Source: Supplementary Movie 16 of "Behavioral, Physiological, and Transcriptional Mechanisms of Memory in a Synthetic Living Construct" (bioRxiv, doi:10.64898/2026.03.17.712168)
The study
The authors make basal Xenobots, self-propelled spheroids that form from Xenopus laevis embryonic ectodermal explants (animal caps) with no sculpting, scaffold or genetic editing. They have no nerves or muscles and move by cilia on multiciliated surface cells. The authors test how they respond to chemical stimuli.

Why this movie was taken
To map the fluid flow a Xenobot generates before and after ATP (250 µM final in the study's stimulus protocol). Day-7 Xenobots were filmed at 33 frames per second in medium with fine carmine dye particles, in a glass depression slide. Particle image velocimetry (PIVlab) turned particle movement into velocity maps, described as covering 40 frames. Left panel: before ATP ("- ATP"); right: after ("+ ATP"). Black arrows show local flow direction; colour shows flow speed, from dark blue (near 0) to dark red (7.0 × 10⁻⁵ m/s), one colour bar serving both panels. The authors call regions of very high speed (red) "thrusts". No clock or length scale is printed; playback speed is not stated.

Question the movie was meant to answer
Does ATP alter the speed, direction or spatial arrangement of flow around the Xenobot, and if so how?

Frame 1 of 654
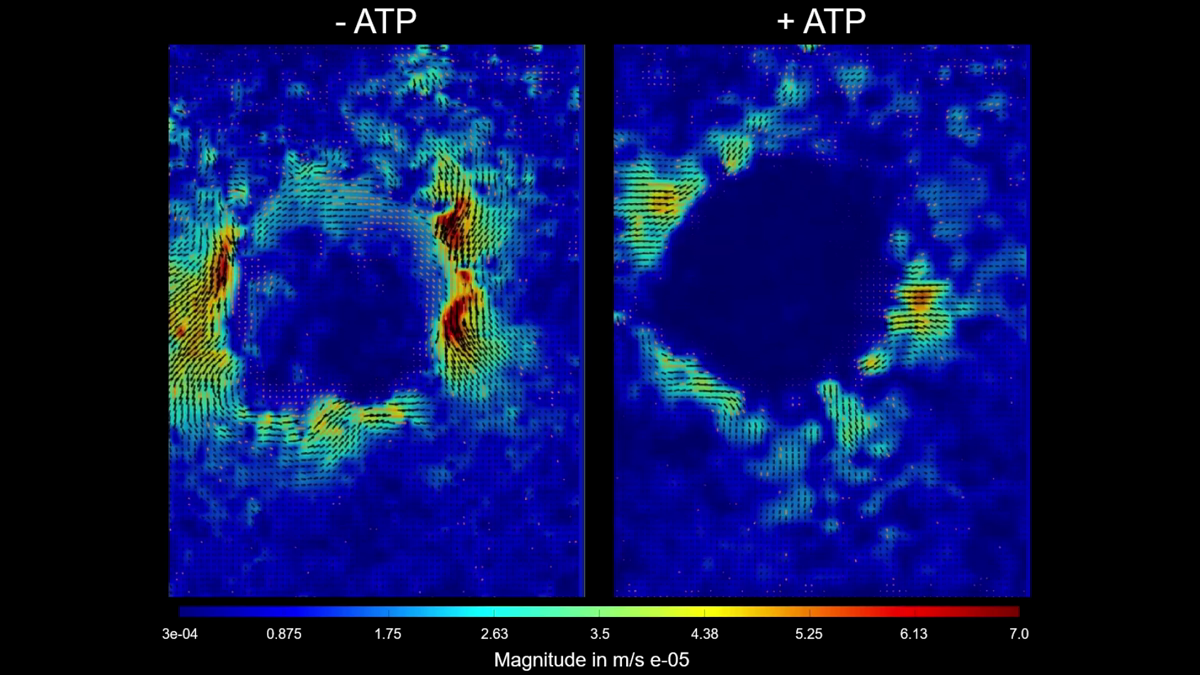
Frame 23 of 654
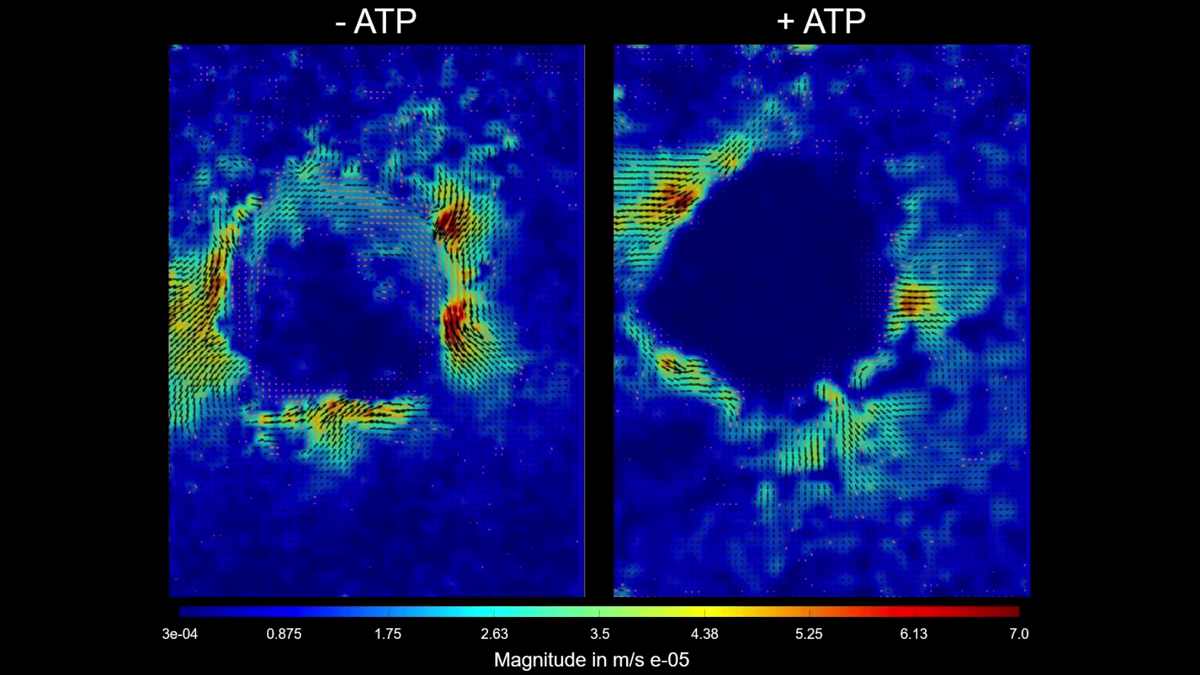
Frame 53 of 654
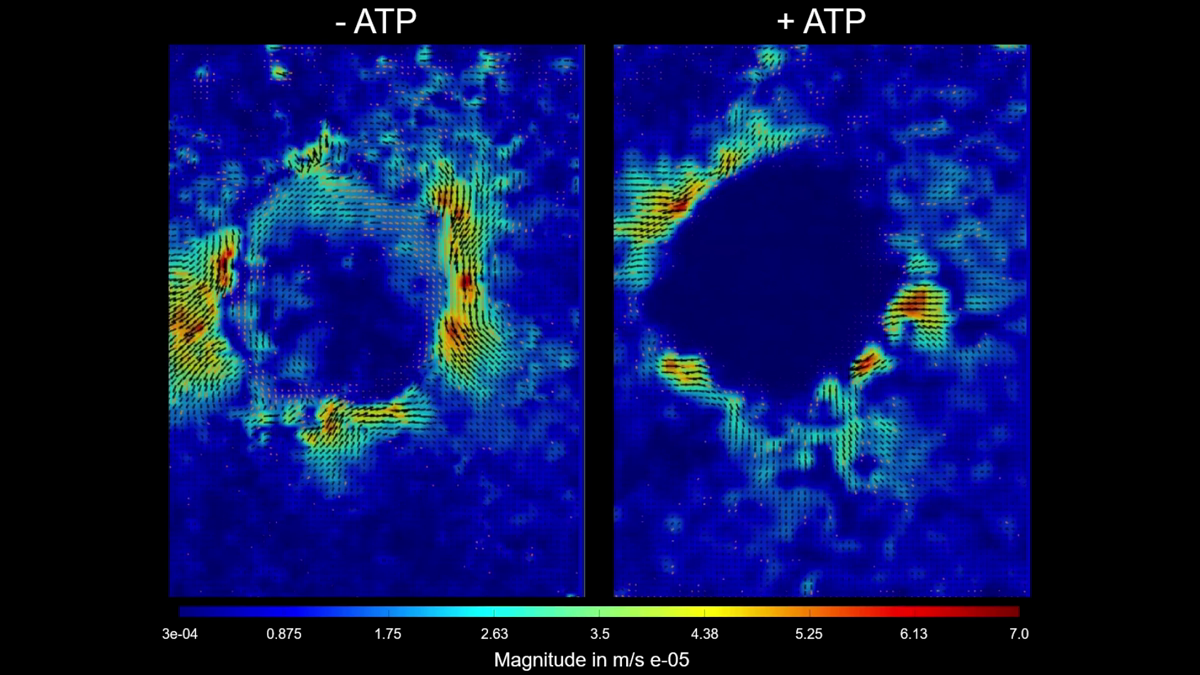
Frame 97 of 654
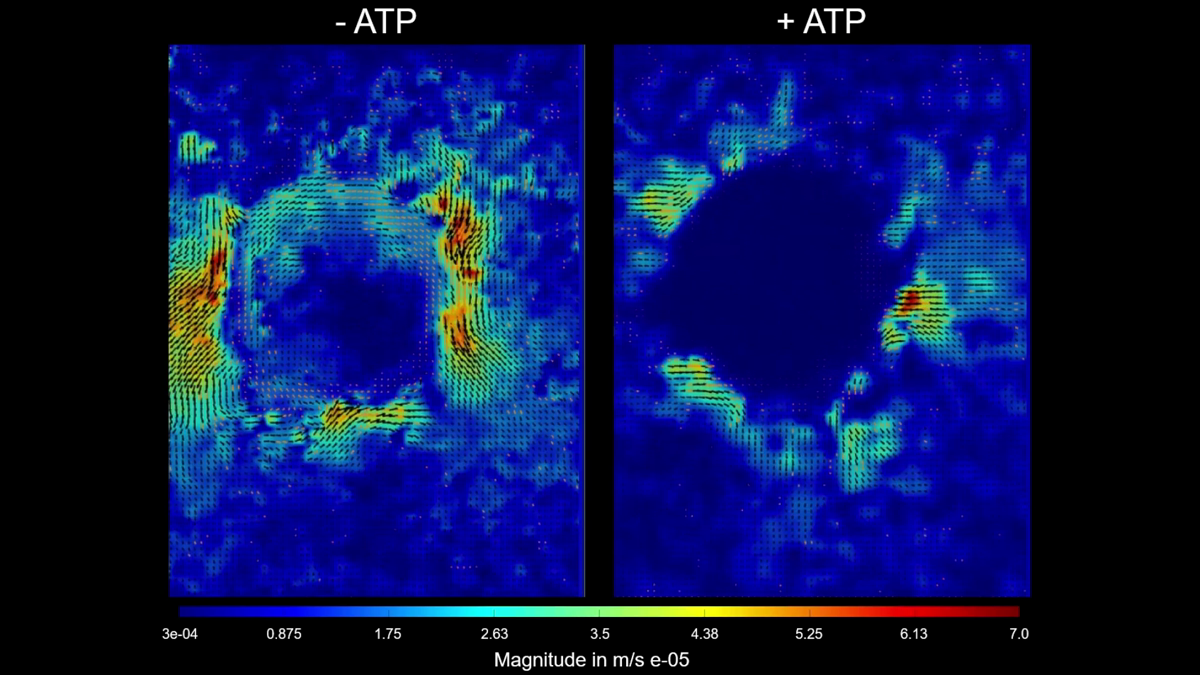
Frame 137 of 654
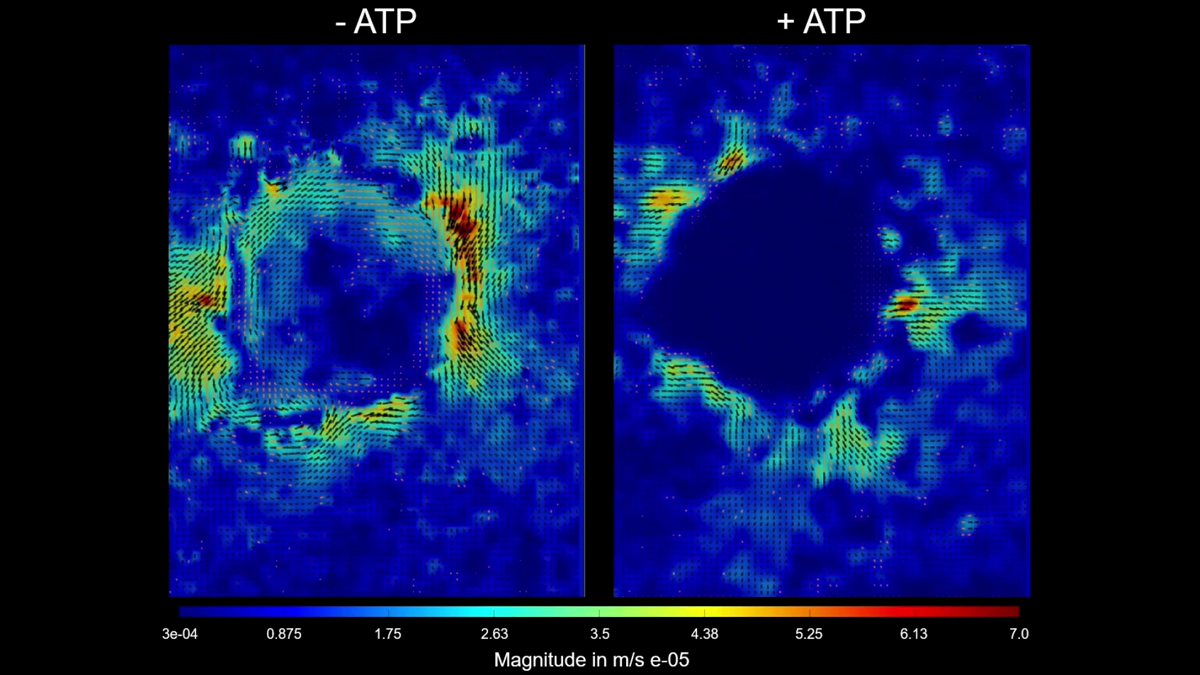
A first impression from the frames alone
The still point looks off-centre, suggesting the body is slowly translating while it turns. Seen: in the averaged map the darkest interior lies toward the lower right of the body, while the upper and left rim bands are broader and faster than the lower rim. The notes describe simple turning about the centre. Established: rigid rotation plus in-plane translation moves the zero-velocity point away from the geometric centre. Inference: a clockwise turn about a point displaced to the lower right carries the geometric centre upward and to the right. The upward part is the expected reaction to two downward flank streams. The body may therefore be starting a slow circular path rather than spinning on the spot. A tilted rotation axis or uneven surface texture could look similar.

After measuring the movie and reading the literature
Untreated Xenobot circles an off-centre pivot
In the one Xenobot filmed here, the body before ATP does not spin on its own centre but turns about a point roughly 0.4 body radii away, so its centre traces a small circle, a motion the paper's own figure already draws as a curved arrow.

First, the limits. The claim concerns one Xenobot. Whether a flow map generally reveals the pivot could not be shown: two attempts to repeat the reading in the spinner and rotator maps failed on registration. The ciliary cause is untested.

Before ATP, this Xenobot turns clockwise about a point well away from its centre, so the centre moves in a circle. The first reader inferred this from one averaged map and was right in the main; the paper's figure already draws the arc.

The map. The slowest interior point is (357,313) in the averaged map and a median of (357,327) across 39 maps. The centroid, transferred from Movie 14, is near (345,296), with radius 111 px. The displacement is 0.2-0.3 radii to the lower right. Top and right rim are fastest, bottom slowest. Arrow normals meet at (351,345), excluding the centroid vertically, though the fit is loose. The stationary + ATP body has no such gradient. Against this, many rim vectors look interpolated, and placing the outline by brightness alone nearly removes the offset, though it settles on the inner rim edge.

The decisive test is raw motion. In Movie 14 the centroid follows a circle of 0.42 radii with 0.35 px error, sweeping 168 degrees while the body turns 172. Equal angles are what one body-fixed pivot predicts. The pivot at the loop start lies on the same side as the map's still point. After ATP the centroid stays within about 2 px.

Corrections. The orbit is sustained, not starting. Motion begins mostly rightward, slightly up, then bends down. The dark spot underestimates the offset, and rim contrast exceeds the 2.4:1 of rigid turning.

Other Xenobots. All 3 of 3 tracked untreated Xenobots move along curved paths: offset about 0.20-0.25 radii in the spinner and 0.67-0.91 in the rotator. But path and body angles agree only in this one; they differ in the spinner (145, 211) and rotator (151, 119). A continuous scale is therefore weakly supported.

Paper and literature. Figures 3D-i and 3F-i draw this Xenobot's trajectory as a clockwise arc; Figure 2 names the movement types; Figure 1 shows another Xenobot's curved path and the ATP slowdown. No pivot measurement turned up in the passages searched. AggreBots are already described by rotational and translational speed and their ratio (PMC12467051), and Anthrobots by circular and linear movement (PMC10811512).

Verdict. Real, largely correctly interpreted, and ordinary. What remains new is one measured pivot offset.

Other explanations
1. Dark spot from unreliable or interpolated PIV, low texture or body shading, only coinciding with the pivot (about 20%): for, orange rim vectors, a flat dark interior, scattered minima in Movie 8, offset sensitive to outline placement; against, arrow directions and the + ATP control. This rival concerns the map, not the orbit. 2. Spinning about the centroid (<2%): refuted, the centroid travels 159 px, 1.3 R. 3. Tilted axis (5%): outline area rises only about 5% over half a turn. 4. Stage or bulk drift (<3%) for the Movie 14 path: it is circular to 0.35 px rms and in step with body rotation. Whole-field flow in some Movie 16 maps (about 241-278, 334-349, 399-408) may be a frame or stage shift; not tested. 5. Slide curvature or wall contact shaping the orbit: not excluded; concerns cause only.

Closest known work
Nearest: the source preprint (passages and figures opened), same Xenobot, same arc drawn; it does not measure the pivot or relate it to the PIV still point. PMC12467051 AggreBots (opened at passages): translational speed, rotational speed and curvature omega/v for ciliated human airway constructs; same kinematic ratio, different cells, no PIV pivot. PMC10811512 Anthrobots (opened at passages): circular, linear, curvilinear, eclectic movement, circular linked to ciliary asymmetry; different construct. PMC12015265 basal Xenobots (opened at passages): 'characteristic rotational motion' becoming linear/arcing after vibration; no pivot. PMC8187229 (abstract only): simulated helical swimming of multi-ciliated spheres. Left as new: only the number 0.42 R for one Xenobot and its agreement with one flow map.

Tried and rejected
Nearest-colour decoding to m/s failed inside the body because the map is darker than its bar; a monotone colour index is used, no absolute interior speeds. First Movie 14 left-panel segmentation caught only the bright crescent; its right-panel mask was sound. Brightfield segmentation of Movies 5 and 7 failed; Flowtrace outline tracing was used, where 180-degree matching flips spoil the printed spinner totals; limiting matches to 60 deg gives 211 deg. Still point in Movies 6 and 8: panel-bound registration misplaced the outlines; brightness-based placement failed its own control on Movie 16, landing on the inner rim edge, so its values are not used, although they run against or do not support the claim (spinner (0.11, -0.03) to (0.12, -0.14) R against a predicted (-0.03 to -0.12, -0.15 to -0.20); rotator minima widely scattered). + ATP panels of Movies 14 and 16 mis-registered by 16 px; only - ATP panels were mapped. An accession in my first draft that came from no tool result has been removed.

